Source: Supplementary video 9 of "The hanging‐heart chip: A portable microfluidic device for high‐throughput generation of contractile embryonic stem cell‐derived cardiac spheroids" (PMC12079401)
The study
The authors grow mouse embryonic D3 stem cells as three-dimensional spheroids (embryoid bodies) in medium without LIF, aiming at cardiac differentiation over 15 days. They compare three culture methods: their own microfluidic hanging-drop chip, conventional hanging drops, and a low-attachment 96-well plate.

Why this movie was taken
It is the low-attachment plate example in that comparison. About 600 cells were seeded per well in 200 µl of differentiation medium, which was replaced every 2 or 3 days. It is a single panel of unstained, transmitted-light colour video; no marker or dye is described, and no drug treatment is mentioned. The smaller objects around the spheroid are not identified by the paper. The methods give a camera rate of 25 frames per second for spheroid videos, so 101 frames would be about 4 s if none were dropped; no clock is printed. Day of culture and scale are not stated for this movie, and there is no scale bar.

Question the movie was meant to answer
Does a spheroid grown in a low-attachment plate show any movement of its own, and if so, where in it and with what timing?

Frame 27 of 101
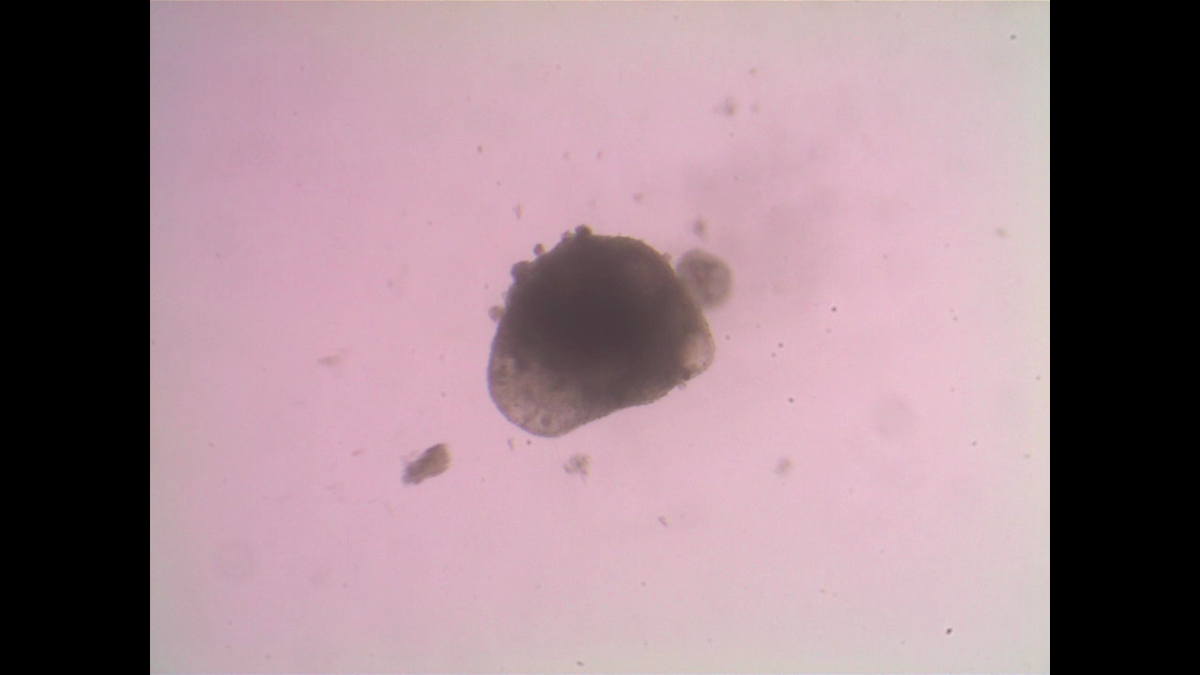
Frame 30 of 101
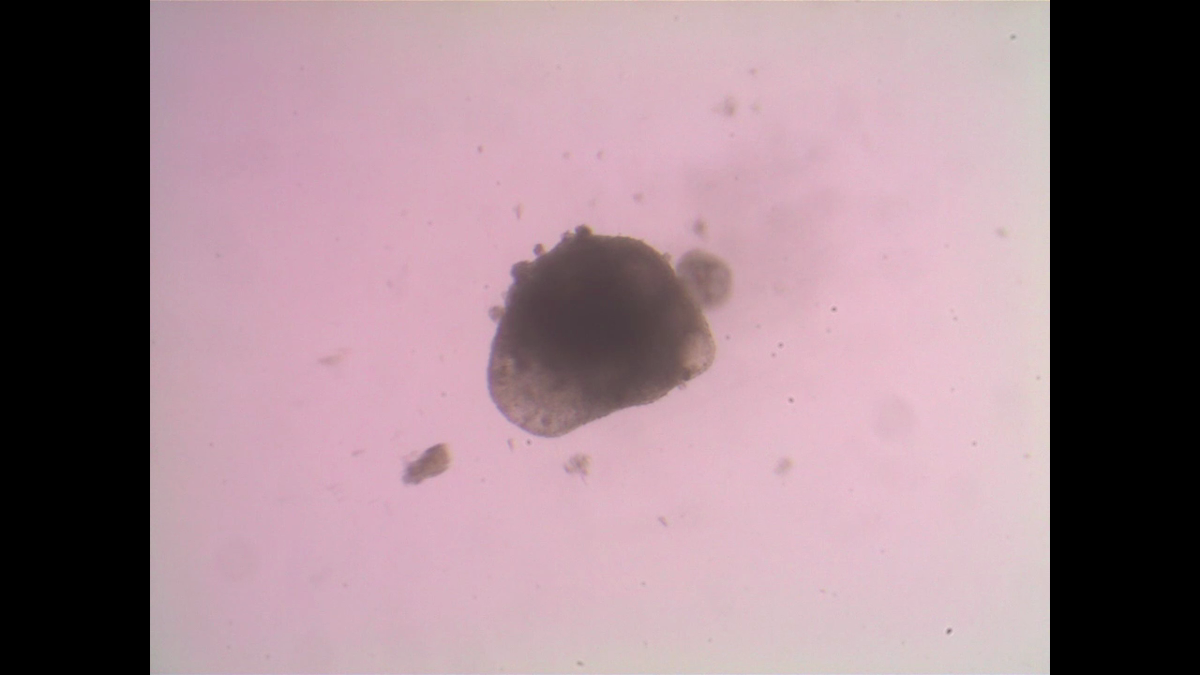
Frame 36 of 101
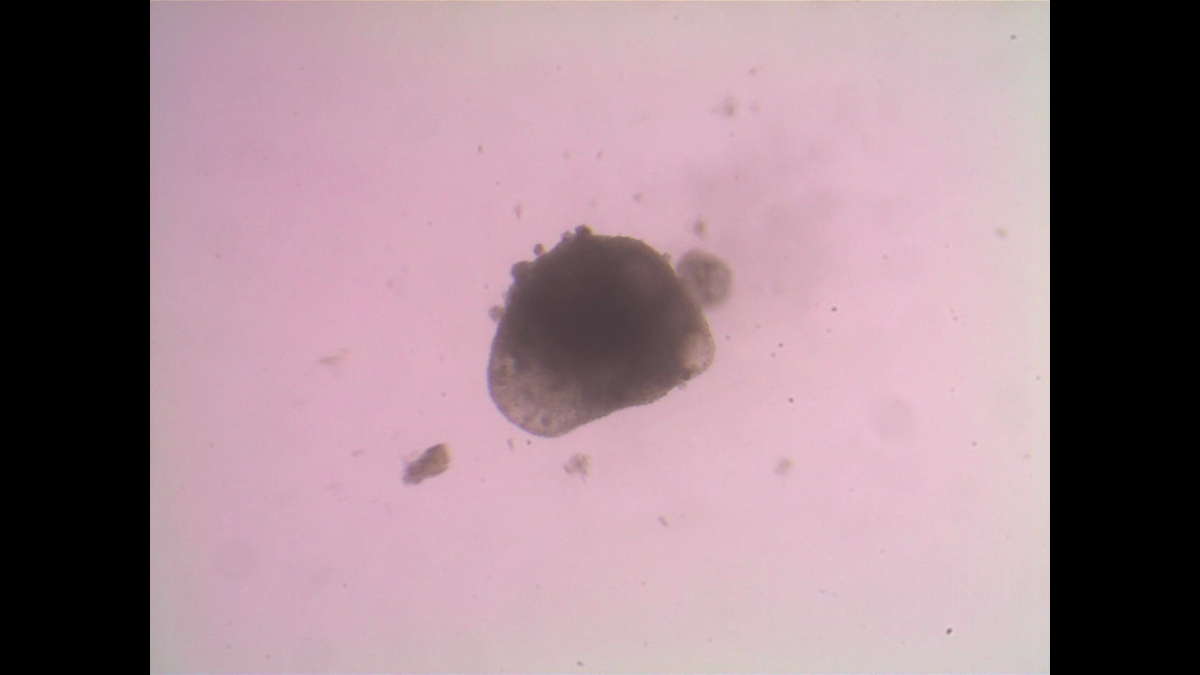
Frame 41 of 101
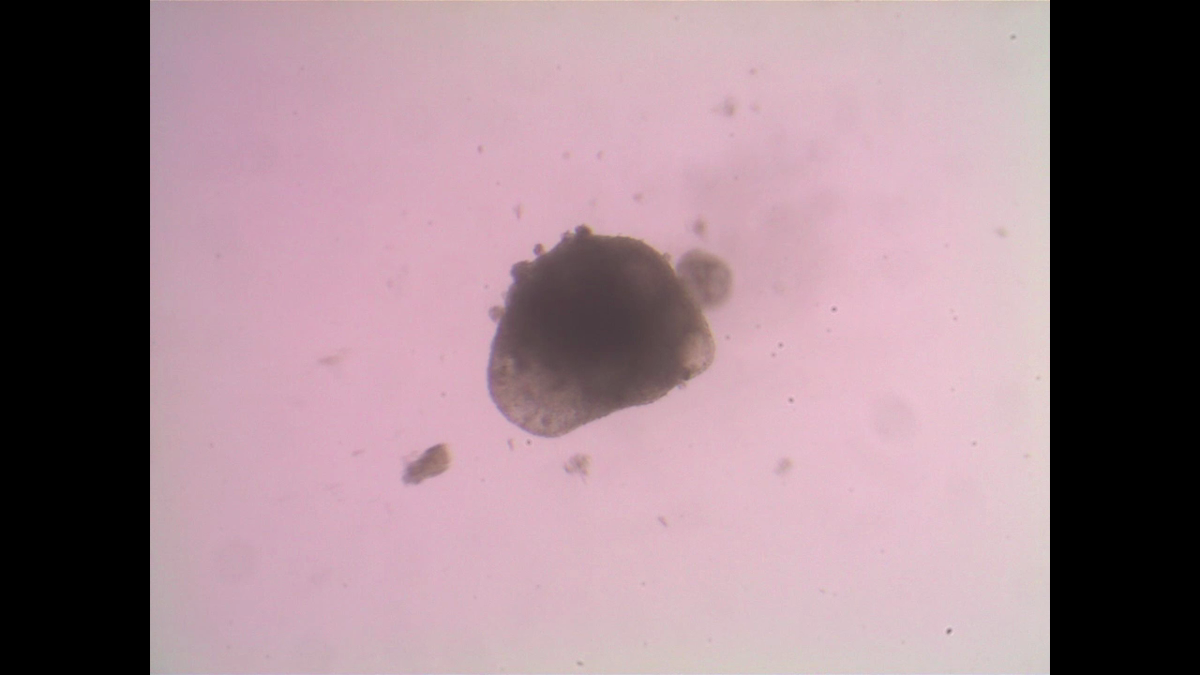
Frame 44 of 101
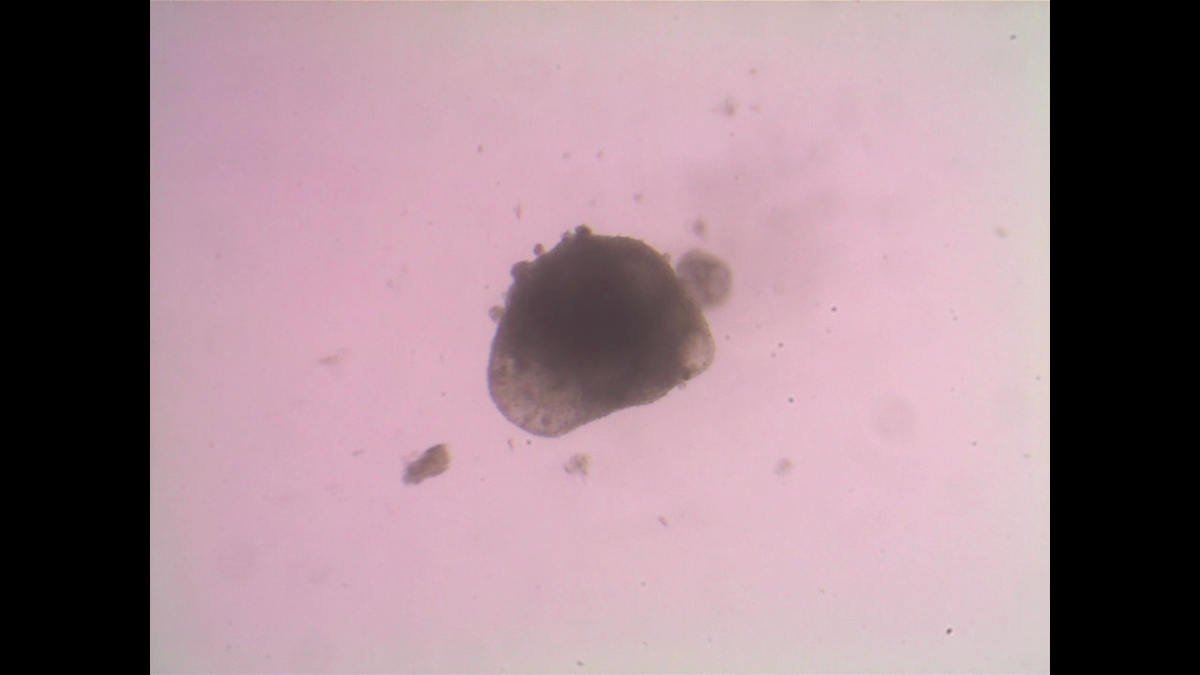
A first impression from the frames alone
One steady rhythm close to one beat per two frames could produce both the fading and the long quiet phase. The notes record bulges on even frames that grow from 18 to about 26, shrink to faint remnants by 40, vanish from 41 to about 80, and return on odd frames from 87 to 101. A real arrest and restart could give this. A patch that never stopped, with a beat interval slightly off two frames, predicts the same order: gradual fade, no visible beats, then gradual return on the other frame parity. Taking peaks near 27 and 98, the sampling slips one frame in about 70, so the interval would be about 1.97 or 2.03 frames, or a shorter alias of it. The changing beat height would then be a slow-motion trace of one twitch and not a change of force. This favours hidden beating over a failing pacemaker for the long quiet phase, but does not prove it. The motion is sub-pixel in the contact sheets, so this rests on the measured notes.

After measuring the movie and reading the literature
A heartbeat-like rhythm the video may have missed
A patch of a mouse stem-cell ball seems to beat, fade, fall silent and start again, but it may well have kept beating while the video's sparse frames fell between its beats.

In one mouse embryoid body from a low-attachment plate, only the lower edge of a small pale lobe moves. Tracking confirms the first reader: it bulges on even frames from 18, peaks at 26 (0.49 px), fades by 40, is still from 41 to 80, and bulges on odd frames from 87, peaking at 97. Five control regions do not alternate. Two facts were left out: an even-frame burst at 4-10 that stops at once, and a rise on all frames from 82 to 87.

Whether it beat during the gap is not seen; timestamps, full-rate video or calcium would be needed. Within this movie the two readings tie. One twitch repeating every 2.03 frames fits frames 18-101 (R2 0.94), and two separate bursts fit equally well (BIC -407 against -408). Half of all re-spaced gaps, 12 of 24, fit too. Frames 18-80 forecast an odd-frame burst at 97 or later, but that forecast already contains the silence.

The sister movies tip the balance modestly. In the hanging-drop movie six bursts swap between odd and even frames at 5 of 5 steps, as sampling slip predicts; in the main movie only 1 of 2 steps swaps, so 6 of 7 together, which chance gives about 6% of the time. On the chip, all 29 beats are about one frame wide, and a rhythm near 2.6 frames explains tall, short and missing beats over 26-50 frames. By contrast s016, consistent with 25 frames per second, shows twitches of 0.14-0.18 s, about four frames (5 of 5 beats); dropping frames from it makes beats shrink or vanish. At 25 frames per second the main patch would beat 740 times a minute with 10-ms twitches, which is not credible for heart tissue. I infer, without direct proof, that these three comparison movies were decimated or sped up.

Against this, no single period joins the whole of any of the three movies. The main movie needs a phase jump of a tenth of a cycle after frame 10, the rise at 82-87 is unexplained, and intervals must hold to about 2% although s016 intervals ranged from 35 to 51 frames. I therefore give hidden near-steady beating about 60% and real arrest about 30%.

The paper's text and Figures 3, 4 and 5 do not analyse this timing; the supplement's pictures could not be opened. The nearest paper, Amidror 2015, describes the same odd/even envelopes in theory. What remains is a caution about reading rates and pauses from this movie.

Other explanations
1) True arrest and restart (about 30%). Fits equally well (R2 0.949, 6 parameters). About half of re-spaced gaps (12 of 24) also fit one rhythm with R2 of about 0.9, because only the parity must match. For: abrupt stop after frame 10 with same-parity restart; the both-parity rise at 82-87; s016 shows that intervals can be irregular. Against: s017 flips at 5 of 5, sub-frame twitches. 2) Mixed: near-steady beating with a brief real pause at 11-17; cannot be separated from a 0.2-frame phase jump. 3) Real change of force at exactly two-frame spacing (about 5%): does not explain the parity change. 4) Codec freezing hides small beats in 41-80 (under 5%): the noise map shows low-activity blocks, but small beats at 36-40 survived. 5) Shake, flicker, repeated frames: excluded by five still control regions.

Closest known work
PMC4448827 (opened), nearest: Amidror 2015, the (1/2)-order sub-Nyquist artefact, odd and even samples following two interlaced envelopes when frequency is near half the sampling rate. Same mathematics; differs in being signal theory, not brief twitches of tissue. What is left as new is only that this published movie probably shows it. PMC9178357 (opened): down-sampled cilia movies give wrong beat frequency; 3-4 times the beat rate advised; different organelle, no false pauses in passages read. PMC10339090 (opened): beating mouse embryoid bodies, nothing on this in passages read. PMC12079401 (opened): the source. PMC6773847 and PMC8178324 (not opened; abstracts): beat-interval variability in stem-cell cardiomyocytes, relevant to the real-pause rival.

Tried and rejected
Against the reading: whole-movie single period rejected in main (R2 0.71), hanging drop (leave-one-out 0.49) and chip (0.53); hanging-drop window fits are uneven (f 0.459-0.490, R2 0.55-0.84); BIC does not favour it; 12 of 24 arbitrary gaps fit; parity flips 1 of 2 in the main movie. The hanging-drop burst order was clearest in dx of the right edge and dx of the bottom edge (all six bursts each); left, top and dy traces caught fewer, and a nearly featureless background box gave scattered false runs of 0.10-0.24 px, unrelated to the burst times, so small bursts in s017 (50-58, 66-71) deserve caution. Illumination banding as a clock did not calibrate the frame interval. First tracking of s012 and s001 failed; s012 was recovered in a check. Decimating s016 reproduced lost beats but not alternating bursts, as its intervals are irregular. Side note, not pursued: s012 (listed as before 1 uM) beats at 2.09 Hz and s016 (listed as after) shows 5 beats in 10 s, the reverse of Figure 5a's labels.

